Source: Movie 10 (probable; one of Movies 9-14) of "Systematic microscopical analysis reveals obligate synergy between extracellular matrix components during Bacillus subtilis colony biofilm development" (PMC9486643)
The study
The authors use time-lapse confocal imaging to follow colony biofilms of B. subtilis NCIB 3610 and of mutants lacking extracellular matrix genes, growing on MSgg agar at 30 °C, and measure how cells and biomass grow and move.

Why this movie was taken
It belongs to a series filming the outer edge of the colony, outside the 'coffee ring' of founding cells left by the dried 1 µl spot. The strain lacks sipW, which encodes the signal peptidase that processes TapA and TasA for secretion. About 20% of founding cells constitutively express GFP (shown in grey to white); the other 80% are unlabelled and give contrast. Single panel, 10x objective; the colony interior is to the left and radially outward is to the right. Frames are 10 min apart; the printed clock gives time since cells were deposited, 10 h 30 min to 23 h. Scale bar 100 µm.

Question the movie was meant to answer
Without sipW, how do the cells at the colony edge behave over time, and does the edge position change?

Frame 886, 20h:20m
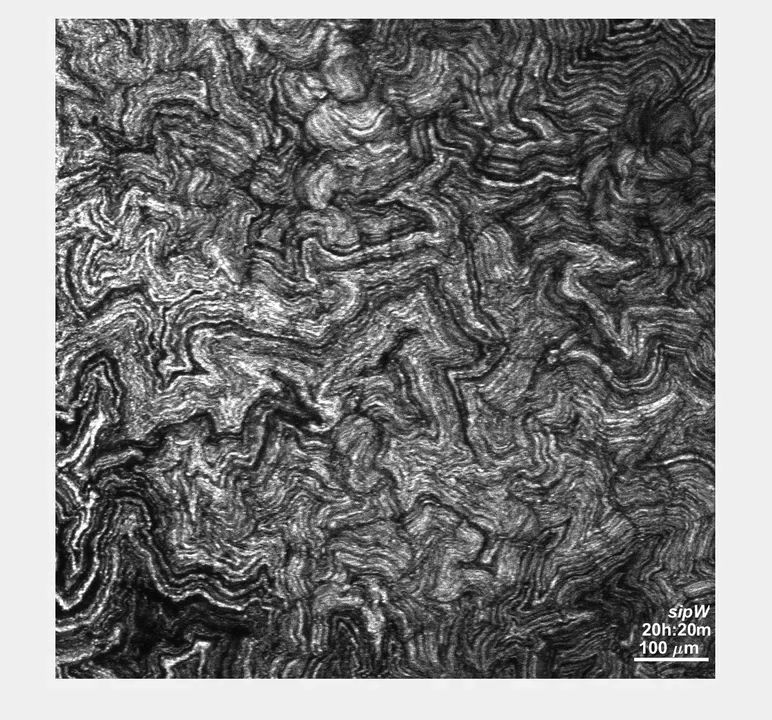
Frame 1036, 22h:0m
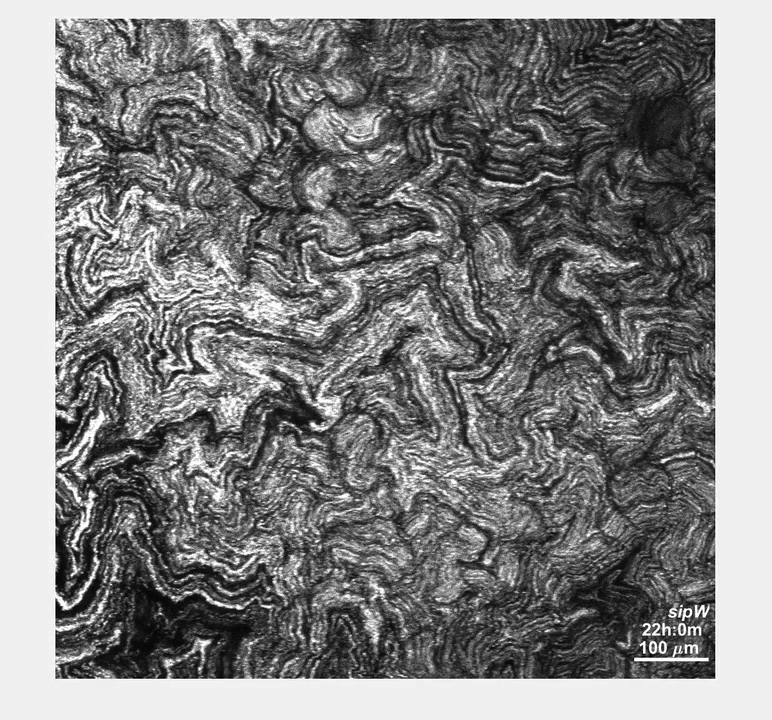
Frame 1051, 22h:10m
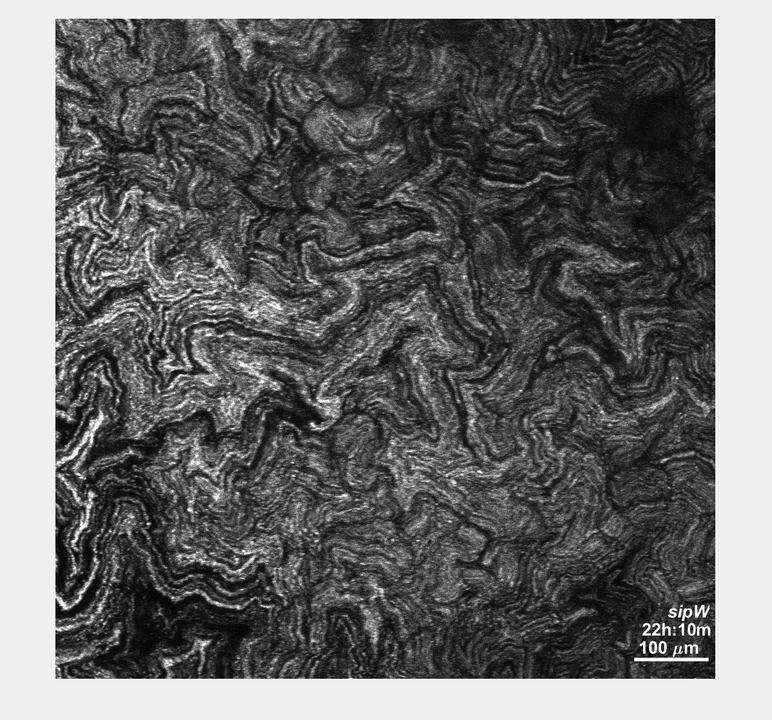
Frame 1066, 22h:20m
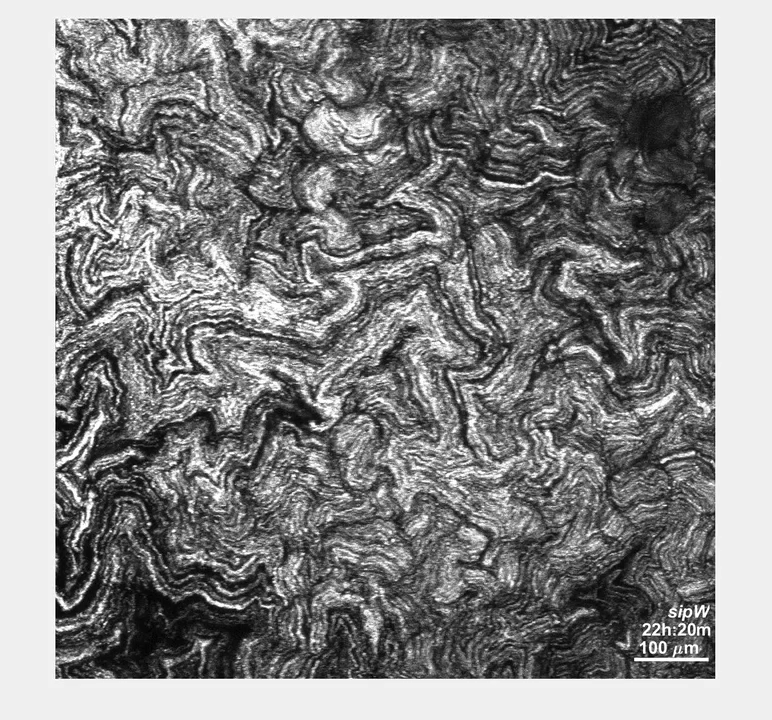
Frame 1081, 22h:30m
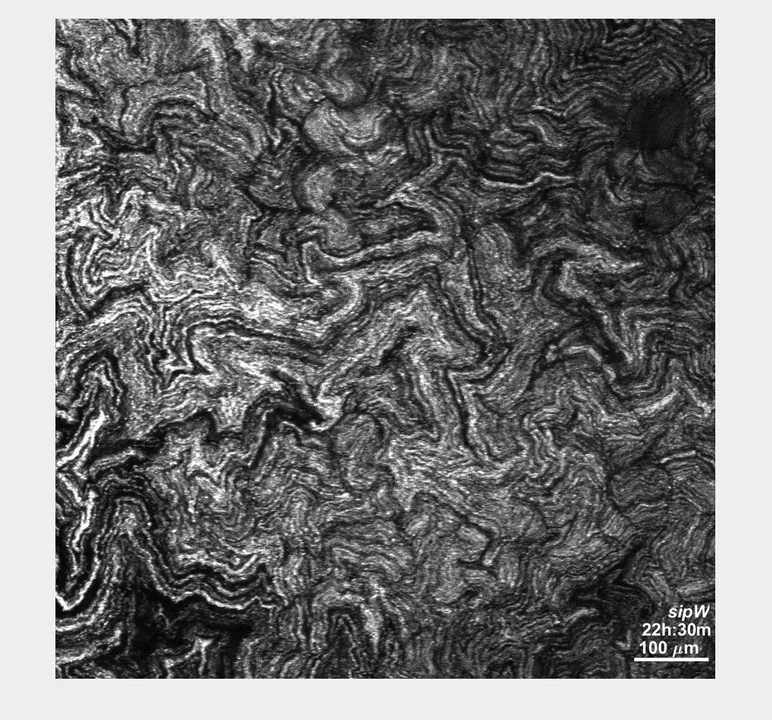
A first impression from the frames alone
A rounded dim region starts at one fan-like block and spreads through neighbouring chains late in the movie. Frames show one block darkening from about 20h20, then a second block, and by 23h the strip between them and an inward lobe. The dimness survives every whole-field rebound, and faint striations remain inside. It starts where chain directions converge in a fan. Inference: the sheet may be lifting or delaminating there, unlabelled cells may be covering it, or cells may be dying. Local death and out-of-plane buckling are known to go together in other B. subtilis biofilms, so an early wrinkle-like event in a strain lacking TasA/TapA processing would be notable. A shadow or droplet above the sheet is a mundane alternative.

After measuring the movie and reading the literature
Chain blocks dim by leaving the imaged depth
In two films of one matrix-mutant Bacillus strain, whole blocks of cell chains go dark inside sharp borders, and in one film the same blocks flip between dark and bright from frame to frame, so they are most likely at a different height from the rest rather than dead.

Not testable here: block height. The movies are maximum projections of z-stacks, and no z data were available. One test came out against my first account: compression before dimming is not distinctive when compared with other positions along the same image border. I withdraw it as evidence.

What is seen. In the main sipW movie several rounded chain blocks at the upper right darken between about 19:20 and 23:00, the upper one to about one third of its surroundings. Three of 4 hand-placed regions fall by more than 0.7 log2 units against a tight annulus; 1 of 100 control discs falls by 0.6 or more. The dark area follows block borders. The blocks drop at separate or shared times; a spreading front is not shown.

What decides between explanations. A second sipW movie, mmc28, shows dark blocks of the same appearance from about 21 h. Measured frame by frame, 3 of 3 blocks flip between dark and bright in successive frames: the right block goes from -1.22 to +0.13 and back to -1.16 within 36 minutes. The three blocks flip together (step correlation 0.85-0.99), while 1 of 90 control discs shows a step as large. Dead or covered cells would not brighten and darken in step. The simplest reading is that these blocks sit at another height and fall in and out of a z-range that shifts between frames. I put this at about 80%. Up or down, and why, is untested.

The reading is weaker for the main movie itself. Its flips are smaller; the middle block does not exceed controls; correlations with field tilt lie within the control range; and the blocks do not regain their starting brightness. Some lasting loss of signal, or covering, remains possible there.

Scope. The pattern appears in 2 of 2 sipW fields that cover these hours and in 0 of 2 other edge fields (tapA, tasA), one of which had a flagged patch rejected by eye. That is too few to claim a sipW effect.

In print. The source paper reports rising biomass in wild type and fewer 3D structures in most mutants. I viewed Figs 1, 3 and 7; none shows dimming blocks, and the Fig. S3 image could not be opened. The nearest paper I opened describes vertical lift-off at defects in chaining B. subtilis by simulation and SEM. What remains new is the live, block-wise view in sipW. The dimming itself is largely an imaging consequence; the topography behind it is the biology. The deposited raw data (S-BIAD474) could settle height and direction directly.

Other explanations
1. Cell death or GFP loss (about 7%). For: slow net decline in the main movie. Against: 3 of 3 measured mmc28 blocks regain brightness within one frame (18 min) and lose it again in step. A smaller contribution is not excluded; no death marker.
2. Covering by unlabelled cells, fluid or matrix (about 8%). For: washed-out texture, 80% unlabelled founders. Against: same reversal in three separated blocks at once. In the main movie it is not directly excluded.
3. Droplet, condensation or shadow above the sheet (about 3%). Against: block-shaped borders, several blocks, two movies, synchronous reversal.
4. Pure display scaling, bleaching or field tilt (about 2%). Against: local normalisation; 1 of 90 control discs behaves alike. Note that the leading explanation is itself partly an imaging effect: the darkness marks the z-range, while the height difference would be real.

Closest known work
PMC6533293 (opened, passages): chaining B. subtilis 168; dark walls between domains, stress at -1/2 defects, vertical lift-off in simulation and in SEM at 35 h. Same: chain domains, walls, out-of-plane structures. Differs: other strain, fixed SEM. What is left as new: live, block-by-block dimming in a sipW strain around 20-26 h; I did not test for defects.
PMC9486643 (source, opened): rising biomass in wild type, fewer such structures in mutants.
PMC11754464 and PMC9759580: seen in search only, not opened. The cell-death-with-wrinkling work was searched for and not retrieved.

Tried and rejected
- Withdrawn: my first claim that the blocks were in the most compressed 1% of the field and that a lower-right patch converged. The reference left out the border strip, and I misread the colours there (that patch was expanding). The same-border test does not support compression as distinctive.
- First mmc28 measurements used misplaced or border discs and averaged over the flips: 15 and 21 of 90, then 32, 10 and 109 of 156 controls fell as much, so averaged dimming did not separate those blocks; only the topleft disc did (0 of 90, 0 of 156), and there moving dark lineages may contribute. Frame-by-frame measurement with corrected discs did.
- Automatic ratio map fails in mmc28 (dozens of false components), so its zero in tasA holds only for slow sheets.
- Dense optical flow returned nothing. Fine-scale focus proxies had opposite signs left and right.

